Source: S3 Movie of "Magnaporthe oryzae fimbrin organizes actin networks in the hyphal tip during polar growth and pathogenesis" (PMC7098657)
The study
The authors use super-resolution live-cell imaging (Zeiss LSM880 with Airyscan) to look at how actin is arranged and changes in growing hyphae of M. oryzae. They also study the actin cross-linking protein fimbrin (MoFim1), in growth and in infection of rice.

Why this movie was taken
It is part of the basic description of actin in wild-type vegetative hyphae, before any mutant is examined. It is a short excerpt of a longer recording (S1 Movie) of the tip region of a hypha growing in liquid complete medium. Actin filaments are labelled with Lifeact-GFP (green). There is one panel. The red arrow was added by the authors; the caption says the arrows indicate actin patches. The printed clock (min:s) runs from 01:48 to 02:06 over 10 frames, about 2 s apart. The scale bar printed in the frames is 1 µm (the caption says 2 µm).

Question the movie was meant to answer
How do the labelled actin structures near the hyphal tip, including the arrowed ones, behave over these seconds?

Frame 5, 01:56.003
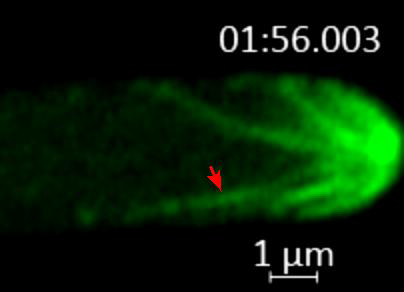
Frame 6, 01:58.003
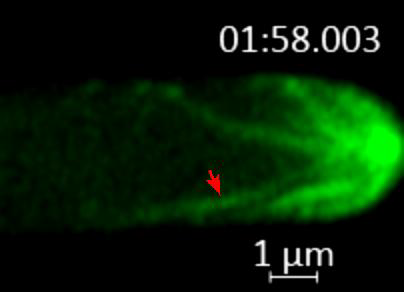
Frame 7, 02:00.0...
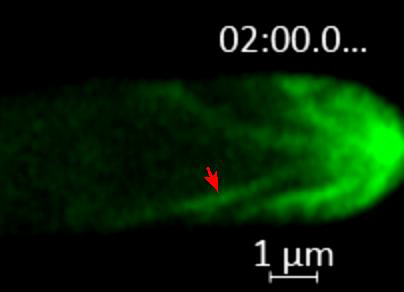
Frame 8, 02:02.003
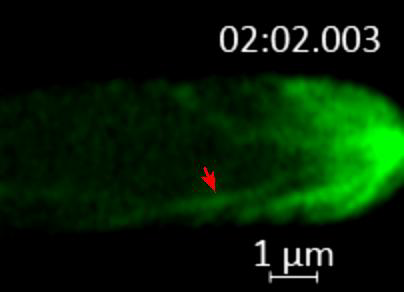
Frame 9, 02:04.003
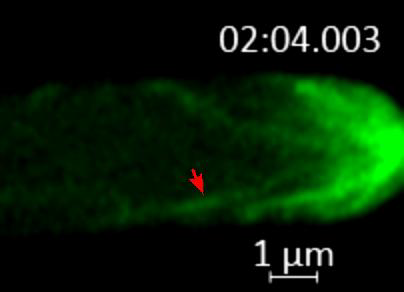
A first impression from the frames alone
A piece of cable, labelled a patch, waits about 8 s and then moves away from the tip while fading. Seen: the arrowed structure is elongated (roughly 0.6-1.1 µm), nearly stationary from 01:48 to 01:56, then steps rearward in every interval to 02:06, about 1 µm in all, and ends as a faint thickening. The caption says actin patch. Known: in fungi generally, endocytic patches are compact, whereas formin-driven cables move away from their growing end. Inference: a switch from held to moving suggests that an attachment at the apex was released, or that a local motor or assembly activity switched on; continuous treadmilling would not show the 8 s pause.

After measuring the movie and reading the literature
Actin cable piece drifts back, then separates
In one growing rice blast hypha, a bright stretch of an actin cable holds still for about 10 seconds and then shifts away from the tip, and a few seconds after the published clip ends a gap appears in the cable and its rear piece travels backwards.

This rests on one event (1 of 1) in one hypha. The tests that would show its cause (a bleached mark, paired tropomyosin and patch markers, fast volumes, formin or myosin inhibition) cannot be run on these movies, and one test here, a track filter over S1, did not single the streak out.

Growing hyphae keep a fan of actin cables at the tip and small actin patches along the side wall. The authors present this clip as patches travelling along cables. The first reader described a piece of cable that waits and then moves back.

The clip is frames 55-64 of S1 at twice the scale, which gave arrow-free images and the seconds before and after. The arrowed object is a streak roughly 0.4-1.1 µm long inside a cable. Its centre stays within about 0.2 µm from 01:44 to 01:56, then lies about 0.8 µm further back by 02:04. The tip grows forward at 0.034 µm/s and overall signal is steady, so stage drift and general bleaching do not explain it. Places behind the streak brighten modestly as the front fades. The observation holds. 'Pause then move' beats constant speed only slightly and ties with gradual acceleration.

Just after the excerpt, at 02:10, a gap opens in the middle of the cable. A rear rod of about 1.7-2 µm goes on moving back at about 0.18 µm/s to 02:18. This favours a cable fragment over a round patch. It speaks against visible release at the apex as the trigger, because the cable was still joined to the apical zone after motion began. Partial release inside the bundle, and loss of focus, remain possible; that streak and rod are the same material is inferred across two faint frames.

Counter-evidence: rearward tracks in S1 are no more numerous than after shuffling; flank texture shows no bulk rearward flow; the other clear rearward mover, at frames 93-97, is a compact dot, so patches may travel here too. S4 and S7 are too slow to test a repeat.

The paper reports movement along the cable in one sentence and one printed frame, without direction, hold or breakage in what I read. In A. nidulans, 'actin worms' break from long cables and move away from the tip at 0.35-0.4 µm/s, and split cables carried backward were proposed earlier. So this is a likely new example, in rice blast, of a known behaviour. Only the order, sliding before the visible gap, might be new, on one event.

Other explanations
1. Patch or vesicle carried along a cable, as the authors state (about 18%). For: a compact dot moves rearward in this cell at frames 93-97; yeast patches ride cables (established knowledge). Against: the arrowed object is long, merges with the cable, and is followed by a 1.7-2 µm rod. No patch marker in this movie.
2. Rearward movement of the whole cable by elongation at the Spitzenkörper, uneven labelling serving as the mark (about 12%). For: known from photoconversion in A. nidulans. Against: a 12 s near hold; no bulk rearward flow in S1 flank texture, mean lags zero or slightly forward near the tip. That average is dominated by stationary structures and could miss a few sliding cables.
3. Apparent motion: cables leaving the focal plane, a sliding overlap of two cables, or front fading while rear persists (about 15%). For: the cable shifts sideways; the upper cable also fades in the same frames; the filter result was negative; the gain behind the streak is modest. Against: brightening passes rearward, and both ends of the separated rod go back together.

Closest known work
PMC12422587 (opened by keyword passages; A. nidulans 2025) is nearest. Cable pieces ('actin worms') fragment from long cables and move away from the tip at about 0.35-0.4 µm/s while shrinking; one long cable 'is released from the tip and moves basipetally'; another is severed in the middle and its rear part moves off. Same: elongated, rearward, fading, mid-cable gap. Differs: species; worms are tied mainly to patch-associated cables, whereas this cable seems to run into the apical Spk fan; slower here (about 0.18 µm/s); a hold before motion is not described in the passages read. Left as new: M. oryzae, and the order slide-then-gap in one event.
PMC4860496 (opened; A. nidulans 2016): photoconverted tropomyosin moves linearly rearward in cables; longer cables occasionally split and the rear part goes backward along microtubules; strong Lifeact expression slows cables to 0.09 µm/s. Differs: species, marker, no hold in passages read.
PMC2605553 (abstract only): fission yeast For3 model with retrograde flow, formin release, disassembly.
PMC10803693 (opening of abstract only): M. oryzae fimbrin and Pmk1; no such event in what was shown.

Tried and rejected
Greedy ridge following in S3 hopped between two neighbouring cables; replaced by a fixed band in arrow-free S1. The velocity filter came out against the claim: streak 0.11, frame-93 dot 0.24, rearward counts no higher than shuffled. Flank cross-correlation gave no bulk rearward flow. The gaussian fit is invalid from frame 64. My first report gave 0.25 µm/s for the rod; that used frame 71, where the window cuts the rod, so it is now 0.18 µm/s from frames 66-70. A first S1 script crashed; tip speed comes from the rerun, a check.

